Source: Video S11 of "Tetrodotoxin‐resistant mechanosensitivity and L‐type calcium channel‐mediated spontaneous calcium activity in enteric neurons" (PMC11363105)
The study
The authors image calcium in the enteric nervous system (ENS) of explanted embryonic, fetal, early postnatal and adult mouse gut, and test the effects of channel-blocking drugs and mechanical stimulation.

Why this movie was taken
It tests a more physiological mechanical stimulus than pinching the gut wall from outside. An E18.5 duodenum (Ht-PA::Cre; GCaMP6f) is tied onto a liquid-filled needle, and a small amount of liquid is injected into the lumen during imaging. The gut is not pressed against the dish, so its lower wall can expand freely. Tetrodotoxin (TTX, 1 µM), a blocker of voltage-gated sodium channels, is present. Green is GCaMP6f in neural crest-derived cells (neurons, glia, progenitors), brighter when intracellular calcium rises; in about 20% of embryos smooth muscle can also express it. Single panel, spinning disk confocal, ×10 objective. Calcium imaging was generally at 2 frames per second; the real time per movie frame and the moment of injection are not given. Scale bar 100 µm.

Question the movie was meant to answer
Does filling the lumen change calcium in the ENS when TTX is present, and if so, when and where?

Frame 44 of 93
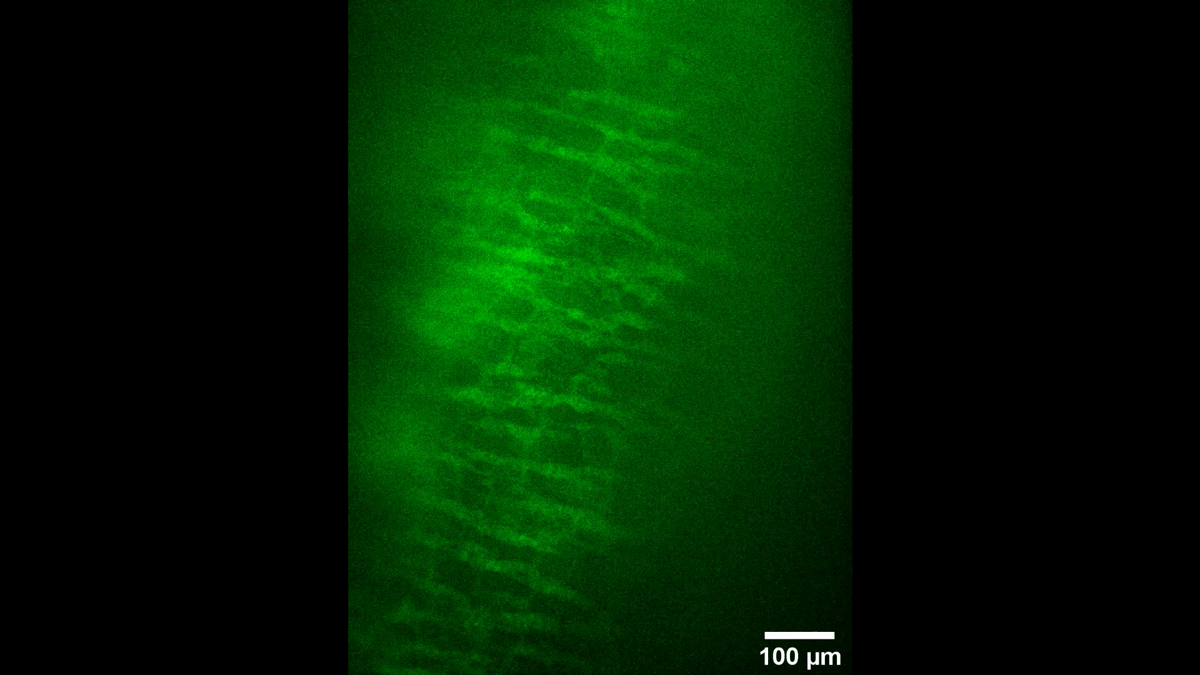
The myenteric plexus, the nerve network between the circular and longitudinal muscle of the E18.5 duodenum, appears here at modest, fairly even GCaMP6f brightness, with no ganglion standing out as strongly active. Its neurons, glia and remaining progenitors, all neural crest-derived, are gathered into bands running mostly around the gut's circumference, joined by thin strands that probably carry neurites and glial processes. At ×10, these cell types cannot be told apart.

In the working gut, filling stretches the wall; enteric neurons sense this directly or through signals from muscle and mucosa, then pass it on by action potentials and synapses to drive motor reflexes. TTX should silence most of those spikes. Injecting liquid therefore asks whether stretch can still raise calcium locally, for example through mechanosensitive channels, voltage-gated calcium channels, TTX-resistant sodium channels, release from stores or ATP signalling to glia.

The ganglia are closely spaced along the gut, and the wall shows no obvious distension, although one frame cannot show whether injection has begun. The hazier, brighter patch along one flank is probably out-of-focus plexus on the curved wall rather than a calcium rise. I take this as a provisional baseline: resting GCaMP6f fluorescence also reveals inactive cells, so only a change over time can show a response.

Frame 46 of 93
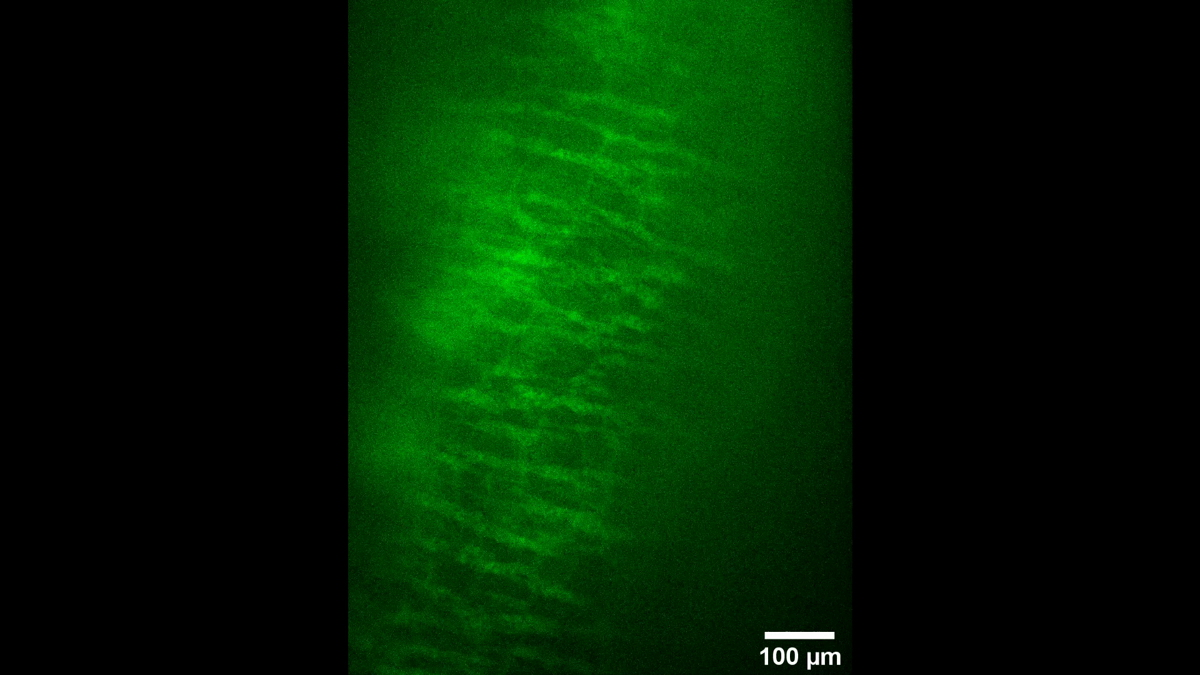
The enteric plexus stays at rest across this interval: no ganglion or group of cells shows a GCaMP6f rise that stands out from frame-to-frame flicker. With TTX blocking most spikes, this quiet is expected, and it suggests that no stretch-evoked calcium response has begun in the cells in view. The brighter patch along the flank also holds steady, which fits out-of-focus plexus better than a calcium transient, although a sustained elevation would look the same.

The ganglia keep almost the same spacing along the gut, so the wall has not visibly distended. A few thin connecting strands become slightly clearer while some neighbouring bands soften, probably because the wall shifts a little in depth. That could be slight drift, residual muscle movement, which TTX need not abolish, or the first hint of filling; these frames cannot separate them. The baseline therefore still holds.

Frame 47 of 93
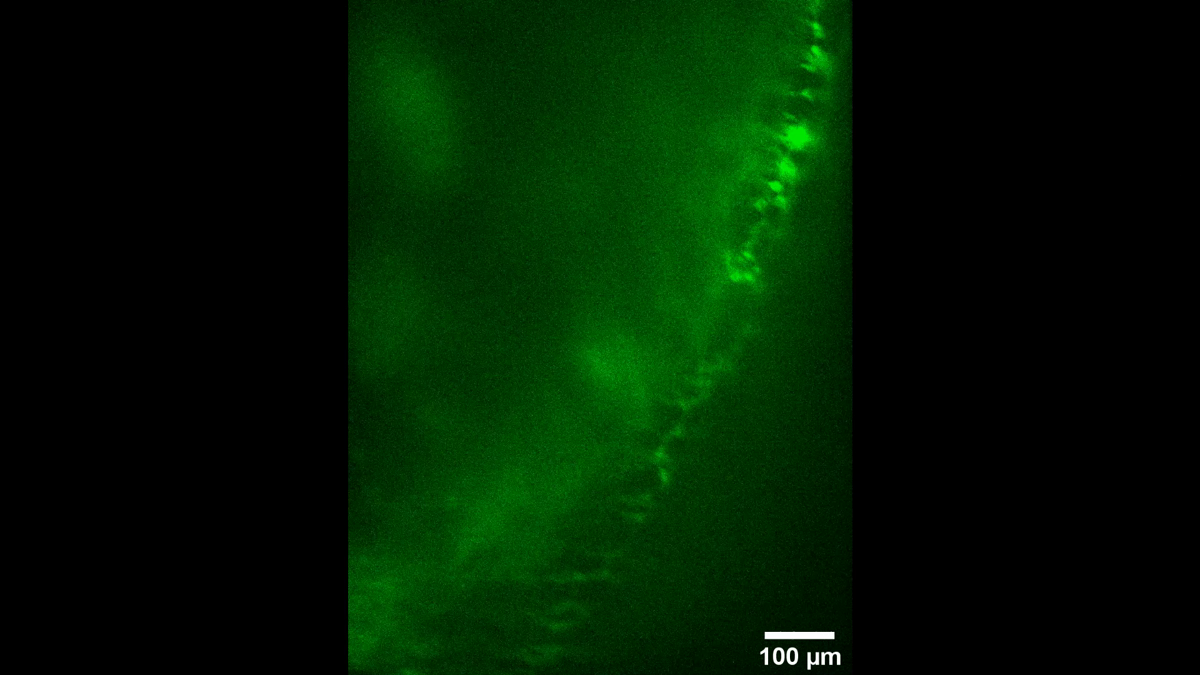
The duodenum has been filled: between these two frames its wall bulges outward abruptly, so this is almost certainly the injection. The focal plane that lay across the plexus now cuts through the expanded gut, leaving the myenteric ganglia as a beaded line along its margin around a mostly dark interior, while circumferential bands persist only at the lower end.

Several ganglia or cell clusters in the upper part of this margin now have much brighter GCaMP6f than anything at baseline, whereas those lower down stay dim. This may be the start of a TTX-resistant calcium rise in the stretched wall, perhaps through mechanosensitive channels, calcium channels or ATP released by deformed cells. However, ganglia seen edge-on stack more cells along the light path and different cells are now in focus, so geometry could account for some or all of the gain. Later brightening or decay while the wall holds still would separate the two.

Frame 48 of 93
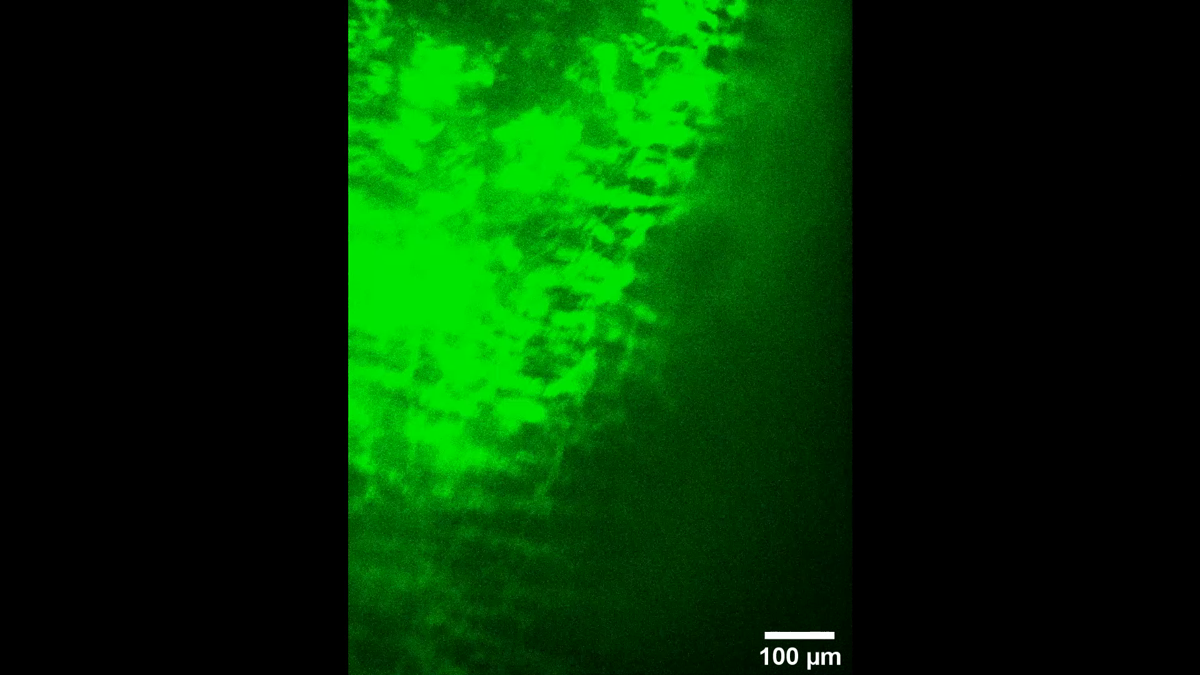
Enteric neural crest-derived cells now show a massive calcium rise, one movie frame after the wall bulged. The plexus is back in face-on view, as at baseline, yet ganglion after ganglion is saturated with GCaMP6f signal. Edge-on stacking therefore cannot explain the gain, and the bright marginal ganglia in the last note were probably the start of this response. The dark gaps of the ganglionic mesh persist, which argues for plexus rather than a muscle sheet, although muscle could contribute to the largest merged patch.

The gut's edge has moved inward, so the wall has probably partly recoiled or shifted in depth; calcium thus stays high after the fastest deformation. The lower bands remain much dimmer, either because they were stretched less or because they lie out of focus.

With TTX present, so broad and near-synchronous a rise suggests that many cells respond locally to stretch rather than through a spreading TTX-sensitive spike volley. The entry route is a guess. In pinched E18.5 gut from the same study, ganglia still light up in TTX, nicardipine, 2-APB or gadolinium given in separate preparations, so L-type channels, 2-APB-sensitive pathways or gadolinium-sensitive channels alone may not be required here either. Several routes may overlap.

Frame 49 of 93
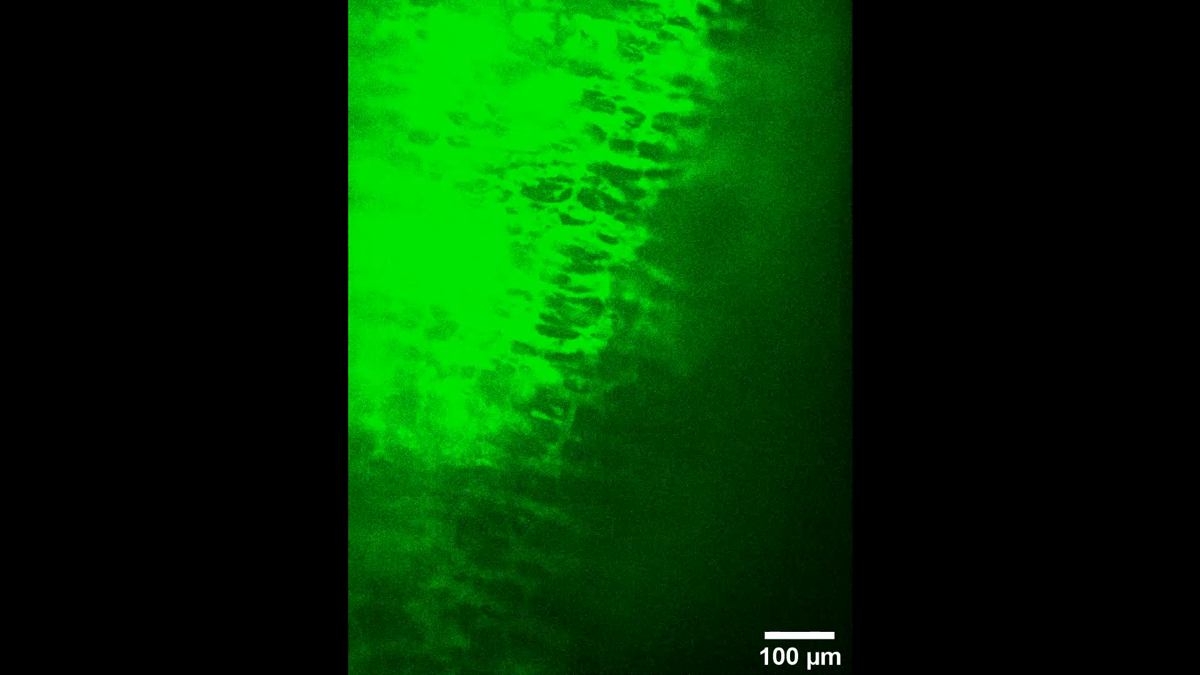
The calcium response deepens and fills in: enteric cells that lay between the bright ganglia of the last frame are now strongly lit too, so separate clusters join into a nearly continuous GCaMP6f-bright net. Near the gut margin, the bars around the oval, unlabelled gaps are bright, so calcium is probably high in strands linking ganglia as well as in cell bodies. That could reflect slower recruitment of glia or neighbouring neurons, perhaps through ATP, or the same cells still climbing. Refocusing and blur from saturated cells also contribute, especially in the featureless inner area, where smooth muscle cannot be excluded.

The plexus slides about 60 µm along the gut in this one frame, with only a small sideways shift and no second bulge, so the wall is still settling while calcium outlasts the abrupt stretch. The lower plexus stays dim although its mesh is partly resolved, making defocus a weaker explanation. The bright-dim border shifts by nearly as much as the tissue rather than advancing through it, which suggests regional activation, probably where strain was greatest, over a travelling wave.

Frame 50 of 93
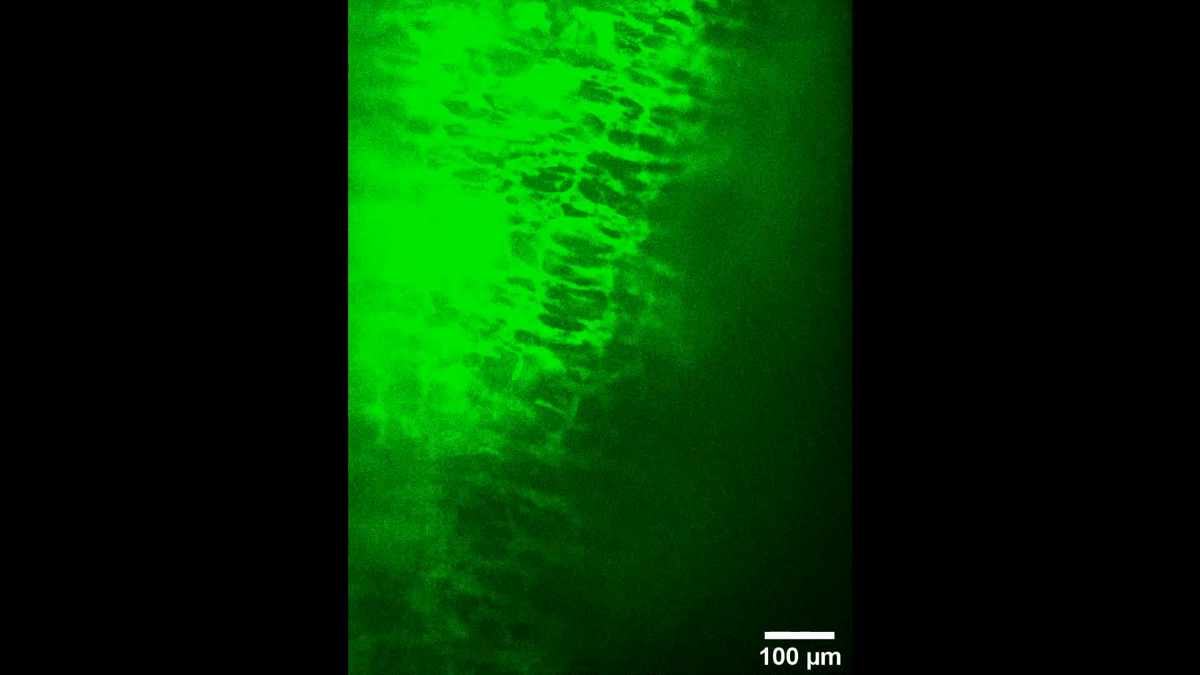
The calcium response has passed its peak in much of the activated plexus and is starting to fall. Gaps in the ganglionic mesh that were filled with glare at frame 49 are dark again, the strands between them look thinner, and GCaMP6f signal eases in the upper and lower parts of the lit region. The same ovals and strands can be followed, shifted together by roughly 15 µm along the gut with their spacing nearly kept, so new stretching is not driving the change. A small focus shift could remove some haze, but a real decline is likely.

Calcium is probably being pumped out or back into stores as stretch-gated entry wanes, although most marginal strands remain well above baseline. The innermost patch is still saturated, which hides any early decay there; those cells may have responded more strongly, or smooth muscle may contribute.

The lower plexus stays dim, and the bright-dim border moves only with the tissue, so the response still shows no spread beyond its original region.

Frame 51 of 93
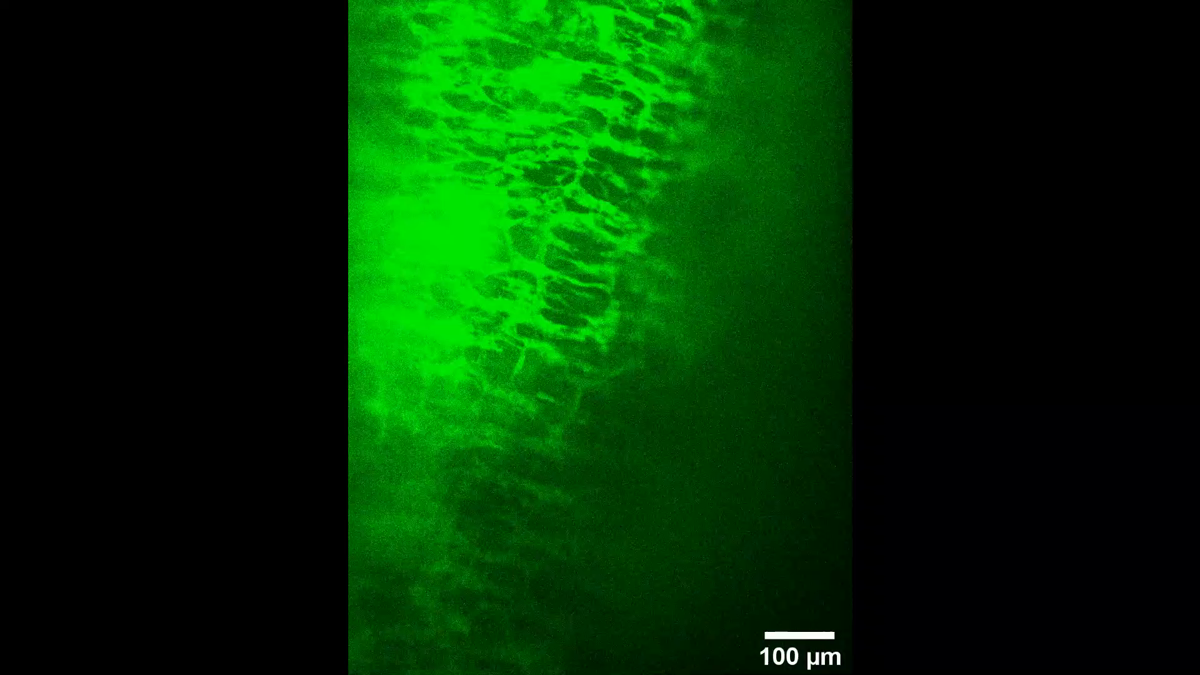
Calcium keeps falling across the activated plexus, and the decline now reaches the edges of the region that was saturated. GCaMP6f glare retreats from the upper and lower borders of the innermost patch, uncovering dark ovals and thin strands. Much of that patch was therefore overexposed ganglionic mesh, which weakens the smooth-muscle explanation there, although its core is still saturated and unreadable.

The same marginal ovals and strands can be matched with shifts of less than about 10 µm, so large movement cannot explain the dimming; a slight change in focus may still sharpen the mesh. Calcium clearance probably now exceeds entry in most cells. If the wall is still distended, this would suggest that the cells respond mainly to the rapid stretch and then adapt, but these frames cannot show lumen pressure.

Ganglia and the thicker strands stay well above baseline, so recovery is incomplete. The lower plexus remains dim, with no delayed recruitment.

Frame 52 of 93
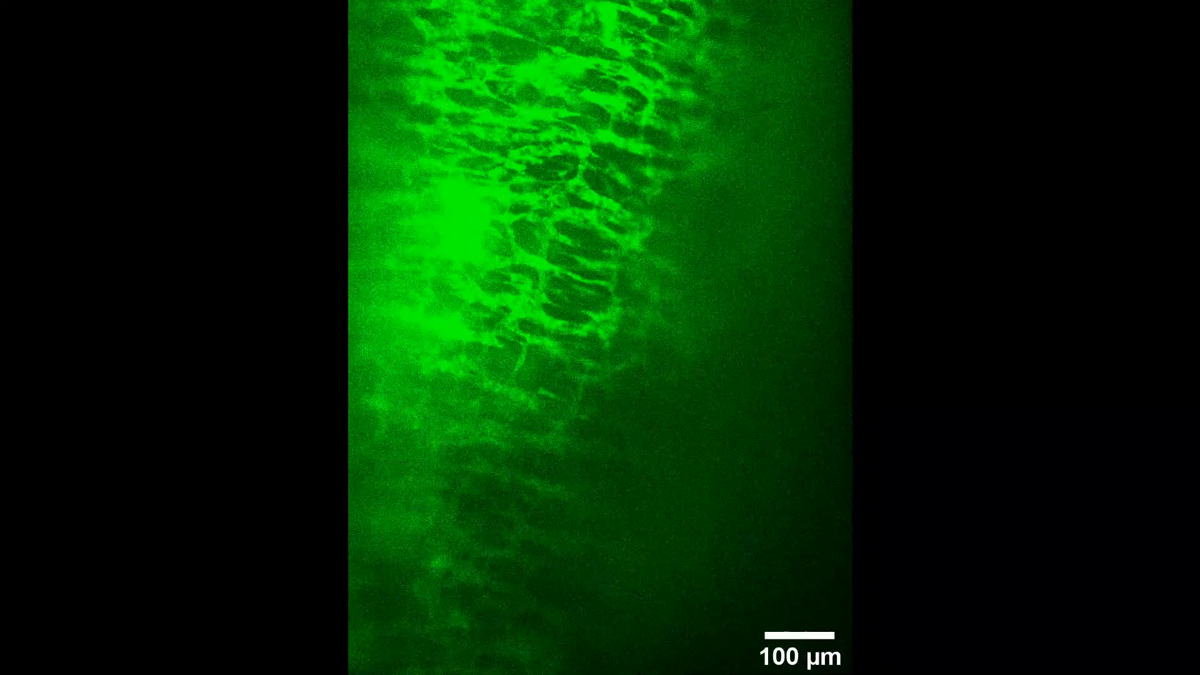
Calcium clearance continues across the activated plexus, and the cells that were still off-scale now begin to show it. The saturated inner patch shrinks to roughly half its width, retreating from both flanks, and GCaMP6f also eases in the lit bands below it. The marginal ovals and the forked strand near the lower border hold almost the same place and shape, so a real fall in calcium explains this better than movement. A thin strand beyond that border fades, however, so a slight focus change may contribute.

The shrinking core need not be a wave moving inward: cells with the highest peaks, or the densest overlap, would leave saturation last. Its remaining centre still cannot be assigned to plexus or muscle. Thick strands and ganglia near the margin dim much less and stay well above baseline, so calcium probably falls over several frames, with GCaMP6f's own decay adding some lag.

Against this fall, one compact focus in the lower plexus brightens within a single frame, while the mesh around it does not. This is probably a calcium transient in one cell or a small cluster, outside the region that responded to the bulge. It is far too local to be the main response spreading, and one frame cannot tell delayed recruitment from independent activity.

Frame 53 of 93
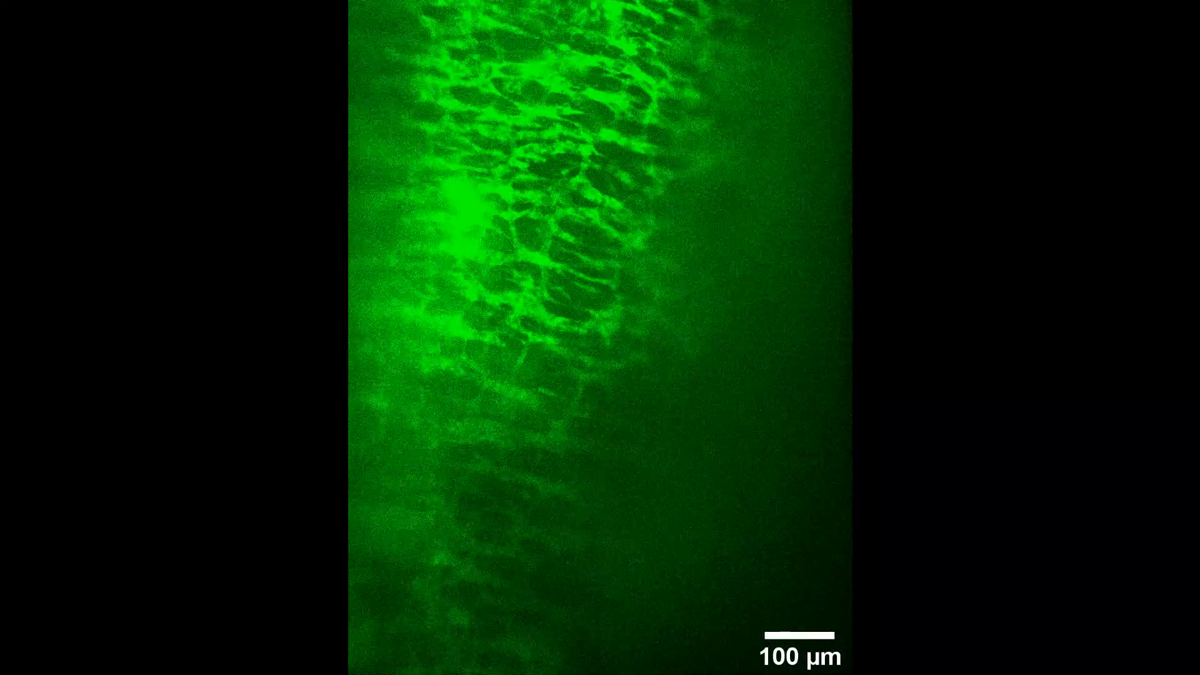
Enteric cells keep clearing calcium, and the fall is now clearest along the inner flank, where GCaMP6f haze drops and separate circumferential bars emerge from the glare. The saturated core narrows again and its outline becomes lobed, at roughly the spacing of neighbouring ganglionic bars. This favours crowded, overlapping ganglia over a muscle sheet, although its centre still cannot be read.

Ganglia and thick strands nearer the margin dim less and remain well above baseline, while the forked strand at the lower border becomes fainter. Thin processes hold little indicator, so they may simply drop from view sooner than cell bodies. The ovals between strands keep their shape and nearly their place, so the wall is not visibly being restretched or contracting strongly.

The lower plexus shows its mesh a little better, probably because less haze or a small focus shift reveals it. Its single bright focus from the last frame is still visible but already fading, and no neighbour follows it. The main response is still decaying where it began, without visible spread.

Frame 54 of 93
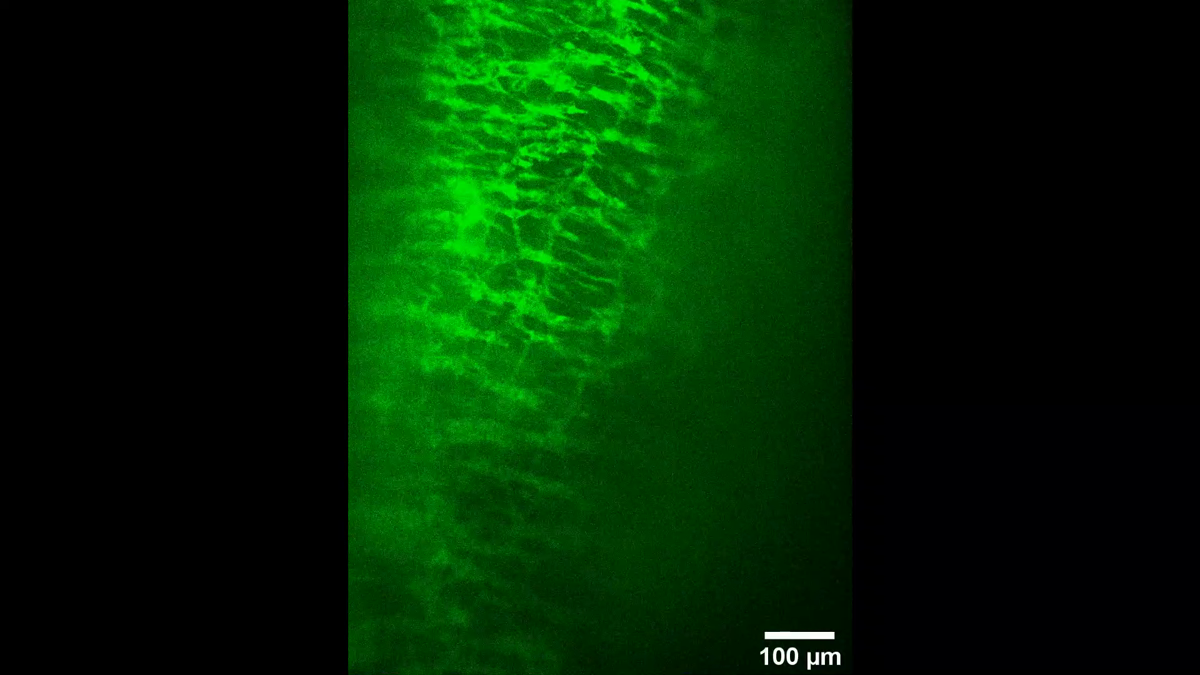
The enteric cells of the off-scale core are now coming back into range, so calcium clearance has reached most of the activated plexus; a few thick ganglia at its upper end stay too bright to read. The saturated core breaks up: a small, very bright upper part remains, while the lower part dims into paler tissue bordered by brighter bars that line up with the neighbouring mesh. That strengthens the reading of crowded, overlapping ganglia, although some muscle signal beneath them cannot be ruled out.

GCaMP6f also falls along the inner flank and in the circumferential bands just below the core, whereas thick ganglionic bars nearer the margin lose less. The ovals keep their shape and place, so tissue movement does not explain the loss. Cells that were clipped hid their earlier decline, so the core's seemingly faster fall need not mean faster pumping.

Much of the mesh is still brighter than at baseline, and the lower plexus stays dim apart from the fading focus. Stretch thus appears to have triggered one prolonged, regional calcium transient, with no second rise so far.

